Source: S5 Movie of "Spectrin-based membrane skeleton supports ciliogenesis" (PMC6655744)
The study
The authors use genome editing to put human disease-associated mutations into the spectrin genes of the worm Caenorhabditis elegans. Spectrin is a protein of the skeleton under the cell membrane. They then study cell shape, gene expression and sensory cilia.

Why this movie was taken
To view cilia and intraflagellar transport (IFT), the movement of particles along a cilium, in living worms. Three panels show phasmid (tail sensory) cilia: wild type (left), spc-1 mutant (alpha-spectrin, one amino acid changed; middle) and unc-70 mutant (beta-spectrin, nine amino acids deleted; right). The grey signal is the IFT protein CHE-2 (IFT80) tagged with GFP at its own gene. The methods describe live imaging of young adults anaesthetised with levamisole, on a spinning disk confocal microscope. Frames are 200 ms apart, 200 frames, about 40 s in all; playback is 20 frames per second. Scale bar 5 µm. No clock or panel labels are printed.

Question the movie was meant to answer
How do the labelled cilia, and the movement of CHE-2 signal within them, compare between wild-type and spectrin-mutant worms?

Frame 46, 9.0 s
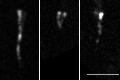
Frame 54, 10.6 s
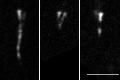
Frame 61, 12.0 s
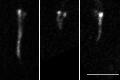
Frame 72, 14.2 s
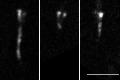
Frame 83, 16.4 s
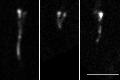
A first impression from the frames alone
Two-speed IFT in the unc-70 cilium: slow inner shaft, hold near 2.7 µm, fast faint escape. Seen: CHE-2 patches cross the inner shaft at about 0.4-0.6 µm/s and usually slow or hold near 2.7 µm. A fainter front then runs on at about 1 µm/s or more (8.2-9.0, 11.6-12.4, 35.2-36.0 s). Known from other worm cilia: kinesin-II alone moves at about 0.5 µm/s, OSM-3 alone at well over 1 µm/s, and both together at about 0.7 µm/s. Inference: the inner shaft may run mainly on kinesin-II, with an abrupt handover to OSM-3 near 2.7 µm. In that case 2.7-4.2 µm is a shortened distal segment, which conflicts with the earlier guess that the distal segment is missing. The path bends at the same place, so tilt, a damaged track or two cilia of different length could also explain it.

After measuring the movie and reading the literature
Short spectrin-mutant cilium keeps two transport speeds
In one shortened pair of worm cilia with a spectrin mutation, cargo moves slowly for the first 2.7 micrometres and about two to three times faster over a faint last 1.5 micrometres, which resembles the usual two-gear pattern of worm cilia at a shorter length, while the cause of the frequent stop between the gears cannot be decided from this movie.

The reader asked whether trains of an intraflagellar-transport protein in a shortened unc-70 (beta-spectrin) cilium go slowly, hold near 2.7 µm and run out fast. That pattern is there, in one animal. What causes it cannot be tested here: there is no motor label, no electron microscopy of this cilium and no second short cilium.

Inner trains move at 0.44 ± 0.12 µm/s (n=7) and outer fronts at 1.23 ± 0.37 (n=8, two of them below 0.9) along the curved path (p=0.002). A fit without guides gives a ratio of 2.2 (95% 1.65-3.04). The same fit recovers 0.72-0.84 µm/s in the wild-type middle segment, against the published 0.73, but reads the wild-type distal segment low. Wild type is also slow in its first micrometre (0.48).

These values fit the known pair of motors: kinesin-II carries trains through the transition zone and is replaced by the faster OSM-3. The reader proposed an abrupt handover. I first read the change as graded, but simulated abrupt and graded cilia give overlapping profiles beyond 2 µm. The movie cannot decide.

The hold is frequent: the brightest point sits at 2.66-2.97 µm in about 110 of 200 frames. It is not obligatory, since trains at frames 52-65 and 104-127 run on. The shaft contains two cilia: its left and right sides are nearly uncorrelated below 2.9 µm, and Fig 3A shows two bases. In one consecutive pair a right-hand train escapes and the next, left-hand train stops, as if one cilium were shorter. Across all trains this did not hold up: 2 of 5 left and 5 of 8 right were followed by a front (p=0.59). A shorter sister cilium is therefore possible, not shown. Likewise, three fronts seem to turn round at 4.5 µm, but returns follow fronts no more than by chance.

The paper reports two speeds in unc-70 cilia with both segments (0.67 and 1.01) and says that short ones are 2-3 µm long with reduced transport. It gives no speeds for those and does not mention the faint moving piece, though a lone dot appears in Fig 3A. The nearest paper I opened is an OSM-3 phospho-mimic with 4.9 µm cilia that keep both segments, both slowed. S5 and S6 Figs add no transport data.

What is left is small: one residual spectrin-mutant pair still shows two speeds, and moving signal about 1.5 µm beyond the shaft visible in a still. Tagged OSM-3 with single-cell labelling of PHA or PHB would settle the rest.

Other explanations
1. Abrupt handover near 2.7-3 µm with a pause for motor exchange (the reader's reading): 30%. For: hold and kink near 3 µm; a simulated step at 3.0 µm reproduces the profile beyond 2 µm. Against: slower still at 1-1.25 µm than a constant inner speed predicts; trains at frames 52-65 and 104-127 hardly pause.
2. One cilium of the pair ends near 2.7 µm (hold only): 50%; evidence above, count not significant. As sole cause of the two speeds: 10%, because at least 2 continuous trains accelerate.
3. Damaged track or roadblock: 20% as contributor. For: 6 of 21 unc-70 cilia examined by TEM had defective axonemes, though these were amphid cilia of normal length. Against: some trains pass.
4. Tilt: 5%. A 2.2-fold ratio needs the inner shaft about 60 degrees steeper in depth if the outer part is flat; the shaft stays sharp (FWHM 2.7-3.3 px). Judged from optics, not tested.
5. Artefact: under 5%. Base drift SD 0.3 px, inner bleaching about 18%, no repeated frames.
6. Faintness because few particles pass: open. Packet mass outer/inner about 50%, 68% and over 100% in 3 events (crude).

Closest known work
Nearest opened: PMC12158429, OSM-3 phospho-mimic; cilia shortened to 4.9 µm with IFT slowed in both middle and distal segments. Same: shortened worm cilium keeping both segments. Differs: motor mutated, not spectrin; both segments slowed, while here outer speed is near normal.
PMC9454703 (opened): review; kinesin-II about 0.5, OSM-3 about 1.3 µm/s, gradual handover, tip turnaround within seconds, largely unaltered turnaround at truncated tips.
PMC11043347 (opened): PHA/PHB single molecules; velocity rises through and beyond the transition zone. Differs: WT and kap-1.
PMC3555962 (opened abstract): gpa-3QL, the two kinesins uncoordinated. PMC3555974 (search text only): gpa-3QL has shorter cilia.
PMC12020746 could not be opened.
Left as new: only the speeds and the faint moving distal piece in 1 severely shortened unc-70 pair.

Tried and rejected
- "Graded, not abrupt": withdrawn. Simulations give overlapping profiles beyond 2 µm, because the 0.8 µm fit window blurs a step; a 0.5 µm window was too noisy (several values at the 4.0 limit).
- "Left strand stops, right strand escapes": clear in one consecutive pair, not over all trains (2/5 vs 5/8, p=0.59); correlation also undecided.
- "Fronts turn round at the tip": three U-shapes by eye, but not above chance (p=0.40), and the detector scored one eye-seen return only 0.28, so it is weak both ways. The stricter automatic search found 6 outer fronts, 3 returns and no front-return pairs.
- Retrograde line-sum fit failed in unc-70.
- Packet centroids of escaping and held trains did not differ (99.10 vs 98.98 px).
- Lateral decorrelation is not specific to unc-70: WT 0.27-0.38 proximally, 0.68-0.79 at 4.8-5.6 µm.

